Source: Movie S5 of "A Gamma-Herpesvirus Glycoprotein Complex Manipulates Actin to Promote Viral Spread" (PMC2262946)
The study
The authors infect cultured cells with MHV-68, a mouse herpesvirus, and use live and fixed imaging to study the infected cell's surface and how the virus passes between cells. Two viral proteins are of interest, gp48 (gene ORF27) and ORF58, a protein that spans membranes several times.

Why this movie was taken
To view live NIH-3T3 mouse fibroblasts about 16 h after infection at a low dose (0.1 p.f.u./cell), so that infected cells lie beside uninfected or only recently infected ones. The virus has intact gp48 and carries ORF58 tagged with eGFP, so green marks infected cells and shows where ORF58 is; it is found more on the plasma membrane than in virus particles. Top panel: eGFP fluorescence (confocal). Bottom panel: transmitted-light (probably phase contrast) view of the same field. One image every 10 s for 5 min; printed clock 0 to 300 s. Scale bar 20 µm.

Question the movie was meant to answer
What do the surface and outline of the infected cell do over these minutes, and how do they compare with those of its neighbour?

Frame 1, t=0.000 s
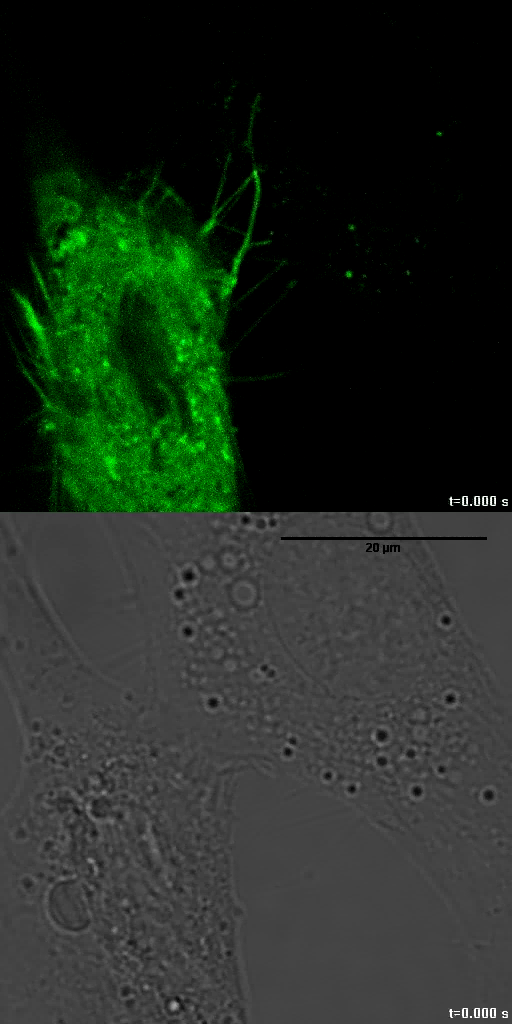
Two NIH-3T3 fibroblasts touch here, and only one is making abundant viral membrane protein ORF58-eGFP. ORF58 spans the membrane several times, so it should be made in the ER and travel through the secretory pathway to the cell surface. Accordingly, the infected cell carries it in a mottled, granular cytoplasm, probably ER, Golgi and transport vesicles, around a dim region that is probably the nucleus.

ORF58 also lines thin processes along both flanks of this cell, so the protein has already reached the plasma membrane. The longest process extends nearly 20 µm, is branched and lies over the edge of the neighbour. A lower one enters the gap and continues, without detectable ORF58, through a small bead to the neighbour's margin, so a fibre about 15 µm long may already bridge the cells. Fibroblasts normally make short, actin-supported filopodia and retraction fibres. Cells infected with gp48-deficient virus, in a companion movie, show few such ORF58-lined processes, so these are probably virus-driven, although one frame cannot separate growing extensions from passive fibres.

The neighbour has a mostly smooth outline and many droplets or vacuoles. Its few bright spots, one of them beside a droplet, could be virions, transferred membrane or autofluorescence. A very dim granular signal fills its cytoplasm but not its nucleus, either autofluorescence or very early ORF58. The coming minutes will test whether the infected cell's processes move, and whether its neighbour's margin stays quiet.

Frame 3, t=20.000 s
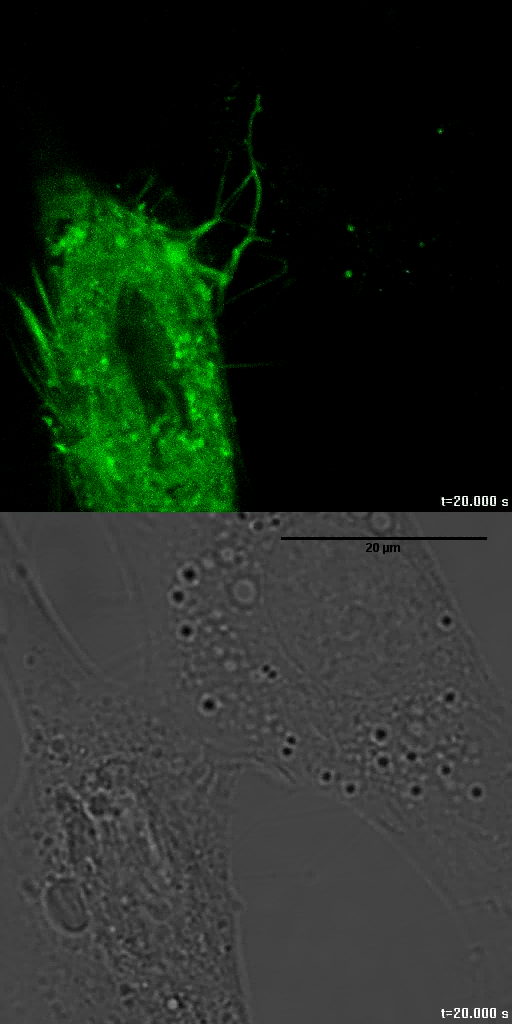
The infected cell's surface is already moving on a scale of seconds, although its longest process has not grown. That process keeps its tip and branch point in place over the neighbour while its base is reworked: ORF58-labelled strands now join the two main stalks to a bright patch at the cell shoulder, and the cell body between them looks drawn back. Cortical contraction beneath anchored processes could do this, leaving stretched membrane as roots. A small focus shift could also bring existing roots into view, so retraction is not yet proven.

The finer processes are clearer evidence of motion. The one leading to the bead swings its base by about 1.5 µm while the bead stays still, as if held at its far end. Another, whose tip already met a fainter strand running back to the long process, bows at that meeting point. Actin turnover or membrane flow at their bases could drive this, but free fibres can also sway passively.

The neighbour's droplets jostle by up to about a micrometre, as in ordinary intracellular transport, and its few fluorescent spots stay in place. Short folds at the contact and fine dark fibres at its far lower edge reshape, so its outline is not entirely still, although folds at the contact could belong to either cell.

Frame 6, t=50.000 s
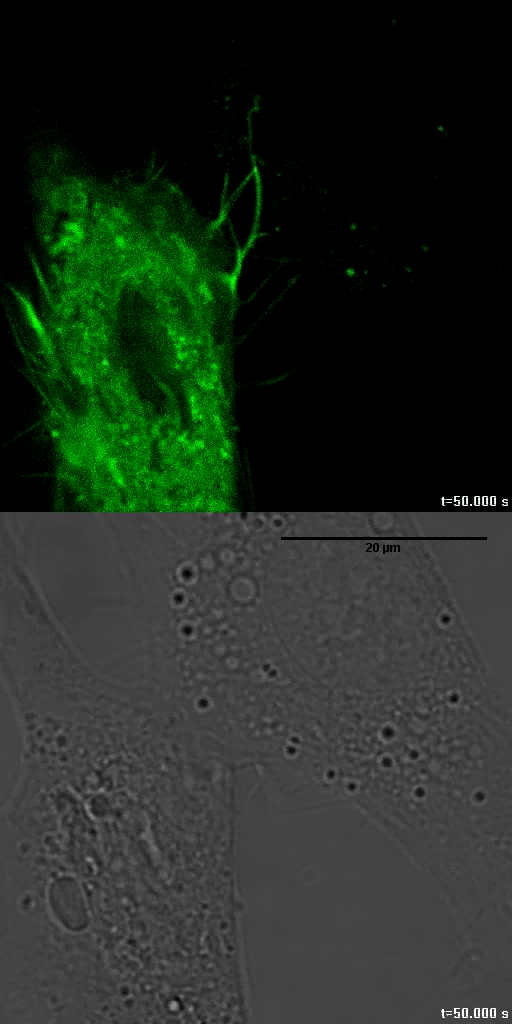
The infected cell's shoulder refills the notch it had left between its long processes, so the retreat suggested at 20 s was at most brief. Over about 20 s the strands rooting the two stalks disappear, the bright ORF58-rich patch disperses, and a dim, rounded margin reaches the stalk bases; lower down, the flank moves outward by more than a micrometre. Local cortical relaxation or a thin actin-driven protrusion could spread membrane back around the roots, although a focal shift could contribute.

The right stalk's base moves outward by about 1 µm while the long process keeps its branch point and nearly its tip. This suggests its far end is held, perhaps by adhesion to the neighbour, while the infected cell's cortex moves beneath its base.

The neighbour's outline also appears active. At 40 s a tall fold, nearly 6 µm long, hangs into the gap from the neighbour's lower edge beside the contact and is gone 10 s later. It carries almost no ORF58, unlike the infected cell's thin margin, so it probably belongs to the neighbour or rises out of the confocal plane. Farther along, at the neighbour's far lower edge, a hook curls up by 30 s with fine fibres beside it, well beyond the infected cell's labelled processes. Small actin-driven ruffles would explain both.

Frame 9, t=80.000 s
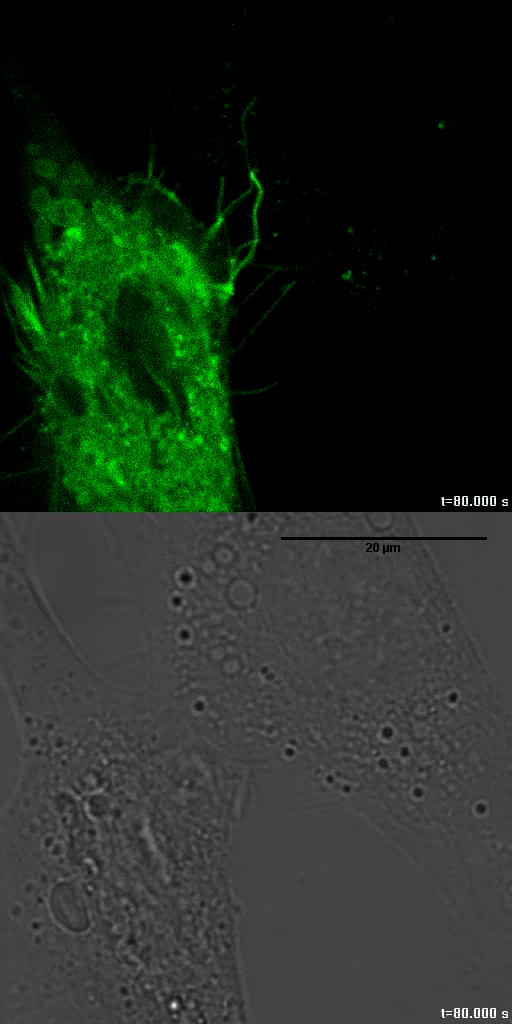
The infected cell's flank passes its outermost position at about 60–70 s and by 80 s is starting to draw in. The right stalk's foot first slides almost 1 µm along the flank, away from the nearly fixed branch point, then moves slightly inward and becomes ORF58-rich. Yet the stalk becomes kinked, and near one bend it splits into two strands. A simple stretched tether should straighten as its foot moves away, so membrane flow, local actin forces or sideways pull at junctions probably contribute.

Along the cell's upper margin, short spikes appear and then join a curved, ORF58-lined ridge, probably an actin-driven ruffle, with organelle-poor cytoplasm behind it. Ring-like profiles, perhaps vacuoles with labelled membranes, become clearer inside, though a slight focal shift could also reveal these.

Transmitted light shows a flap beside the shoulder, in the gap just outside the ORF58-lined margin. It has little ORF58 of its own, so it could be the neighbour's edge or an infected-cell fold outside the confocal plane. At the neighbour's far lower edge the hook loses its tail and fades by 80 s, completing one brief ruffle-like episode while its droplets keep jostling.

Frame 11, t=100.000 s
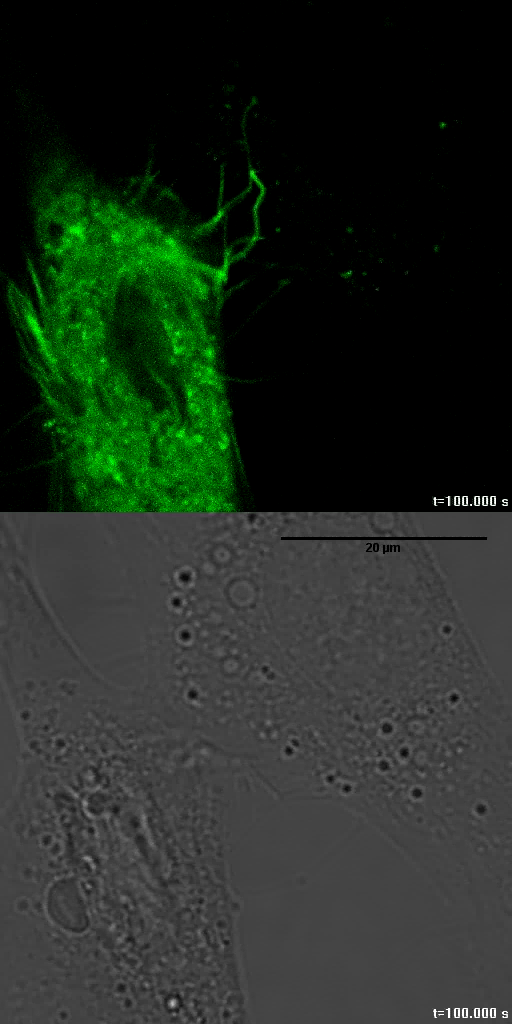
The infected cell's shoulder is changing again: the foot of its right stalk slides along the flank toward the process's far end, about 1.5 µm in 20 s, while the tip and upper branch point stay almost fixed. Shortening that distance should slacken the process, and its lower part indeed stays looped and bent, which helps explain the kinks noted at 80 s. The flank below draws in by more than 1 µm. Between the two stalks the dim margin sinks back and ORF58-rich roots stand out again, as at 20 s, suggesting repeated cycles of cortical spreading and withdrawal.

The upper ridge also breaks up into faint, separate spikes, and the transmitted-light flap bends, then gives way to fine lines running toward the neighbour. A ruffle folding back or collapsing, as actin assembly shifts, would fit both changes, whichever cell owns the flap. However, ring-like profiles nearby blur and gap-side processes fade, so a focus shift may contribute.

The neighbour's droplets move by about 1 µm. Its far lower edge, which had formed a hook in the first minute, is now quiet.

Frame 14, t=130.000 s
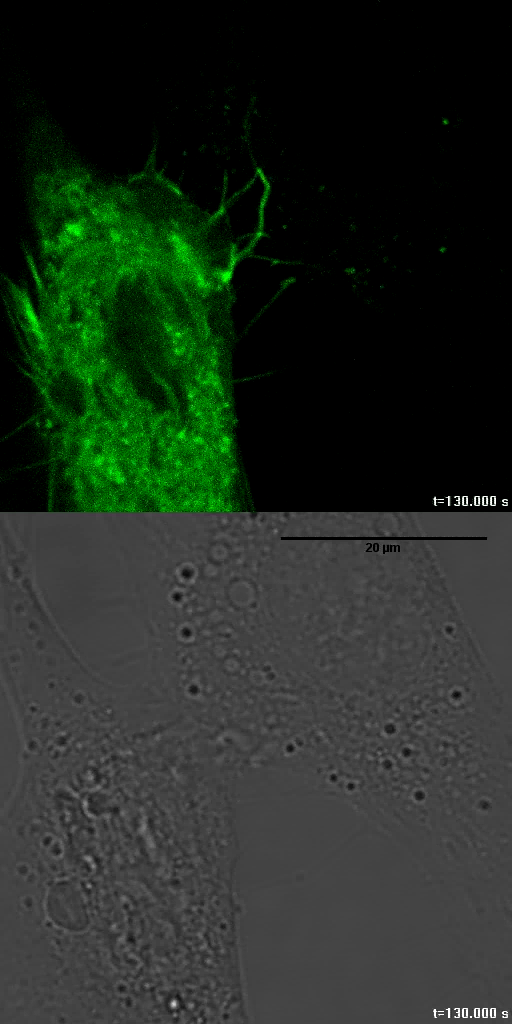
The infected cell spreads its cortex outward again at the shoulder, supporting the cycles of spreading and withdrawal suggested at 100 s. By 120 s a faint, rounded margin bridges the two stalks, and by 130 s a dim, organelle-poor zone fills behind it. The advancing edge overtakes the left stalk's inner root, while an ORF58-rich streak stays deeper, probably in internal membranes. Local actin assembly or cortical relaxation could drive this.

Along the upper margin, transmitted light shows short folds at 110 s that change shape within 10 s, and the ORF58-lined ridge re-forms with spikes at its crest, as in an active ruffle. The long process keeps its kinks and foot, shifting only about half a micrometre; its distal end dims, so its tip is harder to judge.

A gap-side process swings upward, while others sharpen along with the label-free outline of the large vacuole-like body, so focus may contribute. The neighbour's margin stays quiet.

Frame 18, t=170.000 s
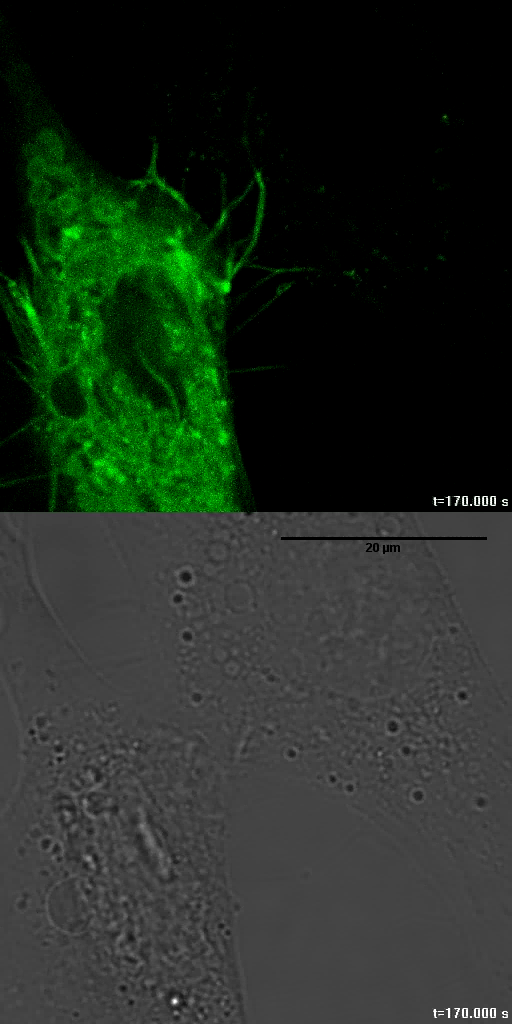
The infected cell now takes up the slack in its longest process. As the ORF58-rich foot slips about 1 µm along the flank, away from the nearly fixed upper branch point, the kinked stalk straightens into a smooth arc. The loop between its two lower strands closes by 150 s, as if the strands zip together. This supports a held far end with tension on the stalk. The side strand toward the neighbour first meets the stalk farther from the foot, about 3.5 µm away at 140 s, then only about 2.5 µm away at 170 s, as if its junction slides along the stalk; adhering membrane tubes can zip and unzip this way as tension changes, though actin could also drive it. By 150 s this side strand can be followed for about 9 µm along the neighbour's lower edge, nearly to a bright spot beside one of its droplets.

The upper ridge becomes a continuous, spiked edge, but the dim cytoplasm behind it broadens and then narrows. A fold at the shoulder curls and stretches by 150 s, then leaves thin lines by 170 s, probably another ruffle collapsing.

Ring-like vacuole membranes and a strand across the nuclear region, perhaps a nuclear-envelope fold, become clearer, but droplet contrast also changes, suggesting focal drift. The neighbour's clearly visible margin shows no comparable remodelling in this interval.

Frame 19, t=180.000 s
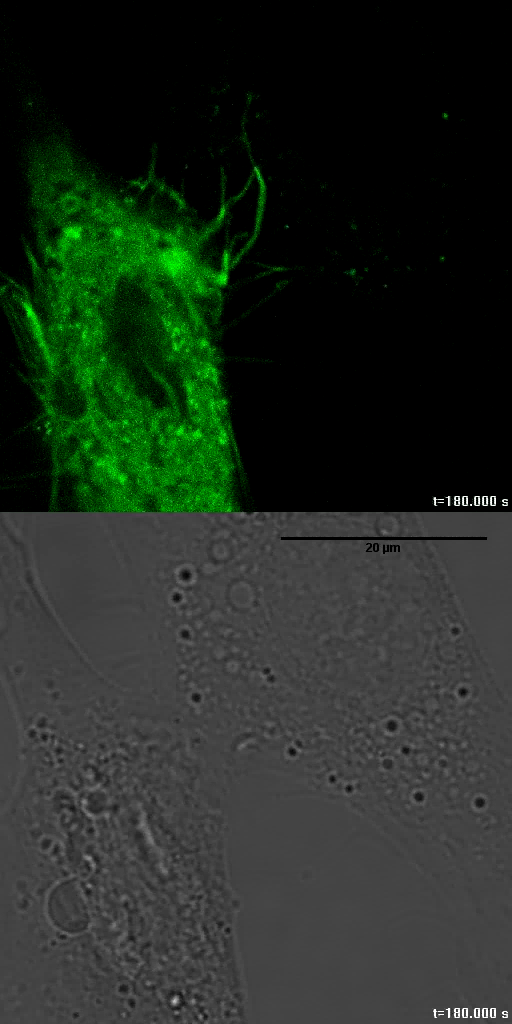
The infected cell begins another withdrawal. Within 10 s the ORF58-rich foot slips nearly 1 µm back toward the process's far end and the flank below draws in by a similar distance, while the branch point moves less than half a micrometre. The main stalk remains a smooth arc, but the neighbouring strand, which ran straight to the upper branch point, becomes wavy, and a fine loop opens again beside the foot. Tension therefore seems to be shared unevenly through the network, with some strands slackening as the cortex shifts beneath them. The tip, faint since 130 s, is visible again near its earlier position, so that dimming was probably focal and not retraction.

A short, curved fold reappears beside the stalk in transmitted light within 10 s. No ORF58-filled sheet matches it in the confocal plane, so it could belong to either cell where the two overlap.

The upper ridge thins and looks broken, but ring-like vacuoles and gap-side processes blur too, so this may be focal drift. The neighbour's droplets jostle slightly; away from the overlap, its margin stays quiet.

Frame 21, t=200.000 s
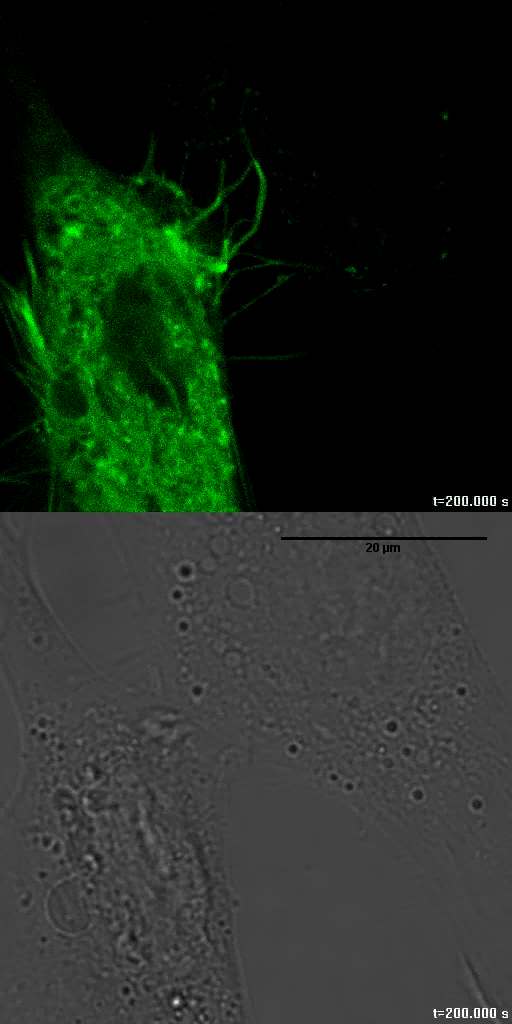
The infected cell's shoulder continues to withdraw, and this time the whole long process shifts with it. The ORF58-rich foot slides about 1 µm in 20 s, and the upper branch point and tip move the same way by almost as much, so the distance between foot and branch point barely changes. The far end is therefore not rigidly held. The lower stalk still regains a bend and a fine loop bows out beside it, as at 100 s, so the strands near the foot do slacken. Between the stalks the rounded margin sinks back, leaving an ORF58-rich root, probably through local cortical contraction.

Along the upper margin, the ORF58-lined ridge now arches over a dim pocket, and a transmitted-light fold develops at the same place, making an infected-cell ruffle likely here; the curved fold at the shoulder vanishes.

The gap-side process leading to the bead appears about 3 µm longer within 10 s, so that ORF58 now reaches the bead. The fibre was already visible there without label, so this is not growth; it is entering focus or ORF58 membrane is spreading along it.

By 190 s a dark fold rises at the neighbour's far lower edge and is about 8 µm long by 200 s. It has no ORF58 and stands more than 20 µm from the infected flank, so it is probably the neighbour's own ruffle; near the contact, the neighbour's margin stays quiet.

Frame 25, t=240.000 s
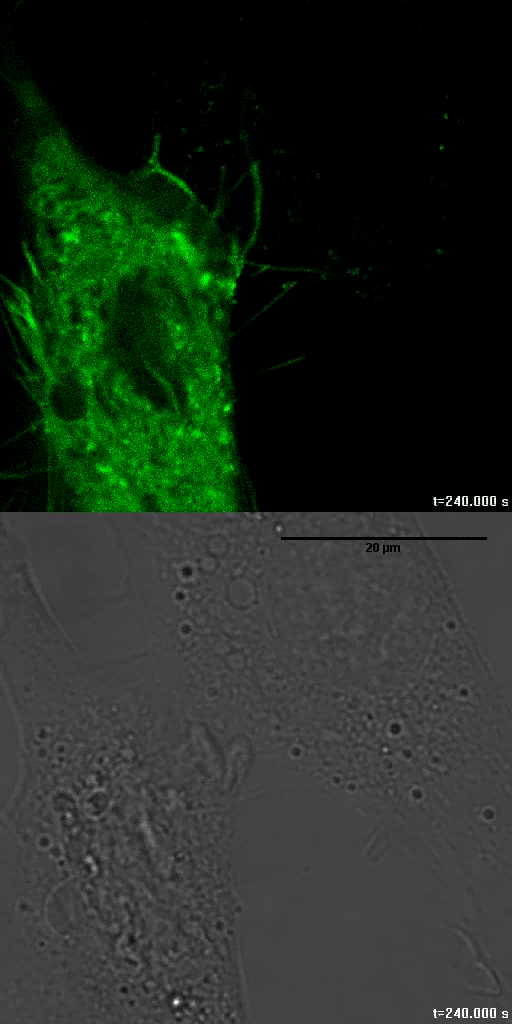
The infected cell now makes its broadest cortical advance so far. By 220 s a dim, organelle-poor zone fills the pocket under the upper ridge and the notch between the stalks, and by 240 s one ORF58-lined margin runs from the spike across the left stalk to the right one. The left stalk's inner root is engulfed, leaving a shorter free stalk. Such an organelle-poor sheet is probably actin-driven.

The flank below also moves outward by about 1 µm. The foot slips about 2 µm away from the branch point, which follows by only half a micrometre, and the stalk straightens as this distance grows to about 12 µm. Gap-side processes tilt as their bases slide while their outer ends hold, suggesting that several are anchored; one forked process loses its lower foothold by 220 s, by detaching or leaving focus.

Two tall transmitted-light folds form over this advancing shoulder, making an infected-cell ruffle likely here.

At the neighbour's far edge the fold splits, branches and bends into an angular shape more than 10 µm along its contour, without ORF58. Small spikes also appear on the neighbour's margin where the beaded fibre meets it. The neighbour is therefore probably ruffling too, on a scale similar to the infected cell's folds but away from the contact and without long labelled processes.

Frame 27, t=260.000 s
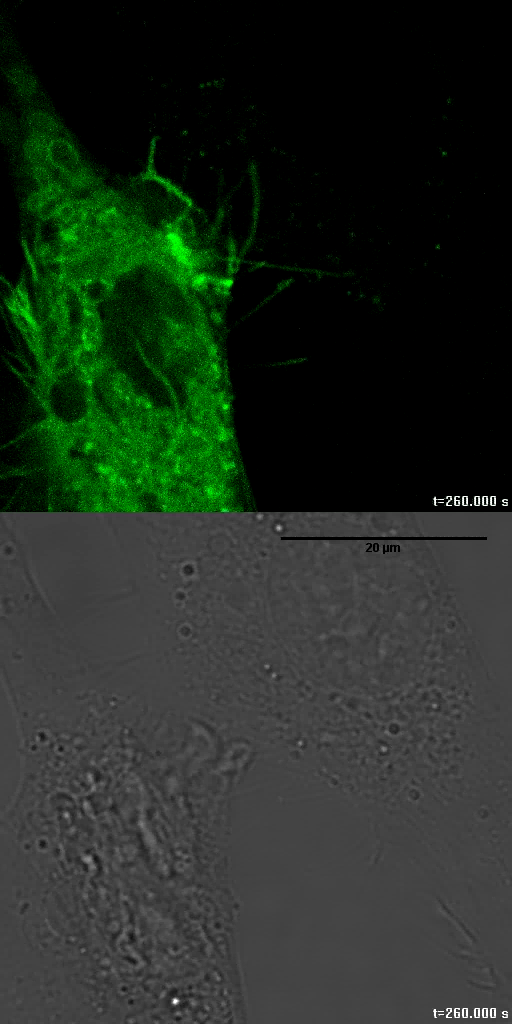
The infected cell's broad cortical advance breaks up and partly withdraws, beginning another turn of its spreading cycle. The upper ridge stays continuous from its spike, arching over a dim pocket. By 260 s, however, the margin between its lower end and the right stalk is faint and notched, and an ORF58-lined strand links the ridge to a brighter patch deeper in the shoulder. The two tall folds shorten and curl into a hook and a loop, as in a ruffle bending back while its actin support reorganises. The long process keeps its arc.

The side strand can now be followed nearly to the bright spot beside the neighbour's droplet, the closest the label comes to making a continuous link. But between 250 and 260 s the droplets of both cells lose contrast and new ring-like vacuoles appear, so a focal shift probably explains some of this apparent lengthening, as well as the stalk fading and patch brightening.

At the neighbour's far edge the angular fold straightens and divides into finer lines. It had started changing shape by 250 s, before the main focal shift, which strengthens the case for real remodelling of the neighbour's own margin, although an unseen third cell cannot be excluded there.

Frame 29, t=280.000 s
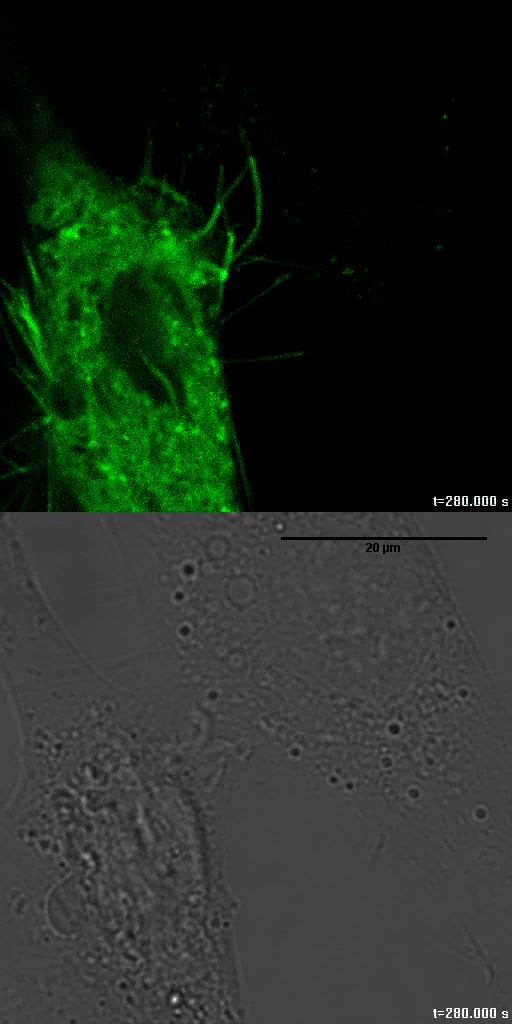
The infected cell's flank withdraws beneath its processes, continuing the retreat that began at 260 s. The ORF58-rich foot slides about 1 µm toward the process's far end and the upper branch point moves about 0.6 µm the same way, so, as at 200 s, much of the process shifts together. The margin below draws inward by about half a micrometre, leaving an ORF58-lined strand beside the flank. Bases of the gap-side processes follow inward while their visible outer ends move less, as if cortical contraction were pulling on anchored membrane. A stout ORF58-rich spike standing on the foot is now more than 4 µm long, compared with about 3 µm in the previous withdrawal, by membrane flow or by zipping onto the thin strand above it.

The left stalk and its strand to the branch point become clear again, so their fading was mostly focal; the long process's tip remains too faint to judge. The upper ridge breaks into faint spikes and the deep patch dims, but droplets darken in both cells, so these losses may be focal too. In transmitted light, the hook lengthens toward the neighbour and the loop opens into angular folds, probably ongoing ruffling.

The far-edge folds along the neighbour merge into one line, then leave a faint fork, so its ruffle appears to be subsiding.

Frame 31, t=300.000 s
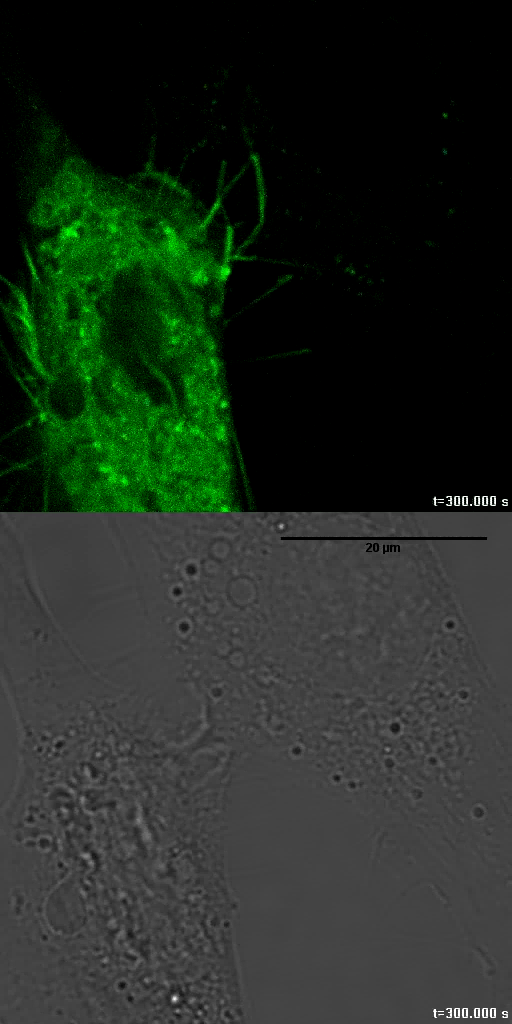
The infected cell turns from withdrawal back to spreading, so the movie ends within another turn of its cortical cycle. At 290 s an ORF58-lined strand still stands beside the flank; by 300 s dim cytoplasm has filled out to it. At the shoulder, a similar organelle-poor zone spreads from the upper ridge to the left stalk and covers its inner root, as at 240 s, probably through renewed actin assembly. The long process keeps its foot and branch point within about half a micrometre. The two arms of the forked gap-side process come together into one thicker strand at the stalk; its fork has moved about 3 µm toward the infected cell since the start, like two tubes zipping together. In transmitted light, a straight fold appears at 290 s and gives way to a crescent by 300 s, consistent with continued ruffling. The sharper vacuole and lost dark flank edge suggest that focal drift contributes.

Near the neighbour's far edge, only a short hook and fine lines remain. Over five minutes, the infected cell repeatedly remodels its cortex, in cycles of about 90 s, beneath long, partly held processes, without clear net growth of the longest. The neighbour probably ruffles too, early and late, but shows no processes of that length with ORF58. No transfer of virus is seen.

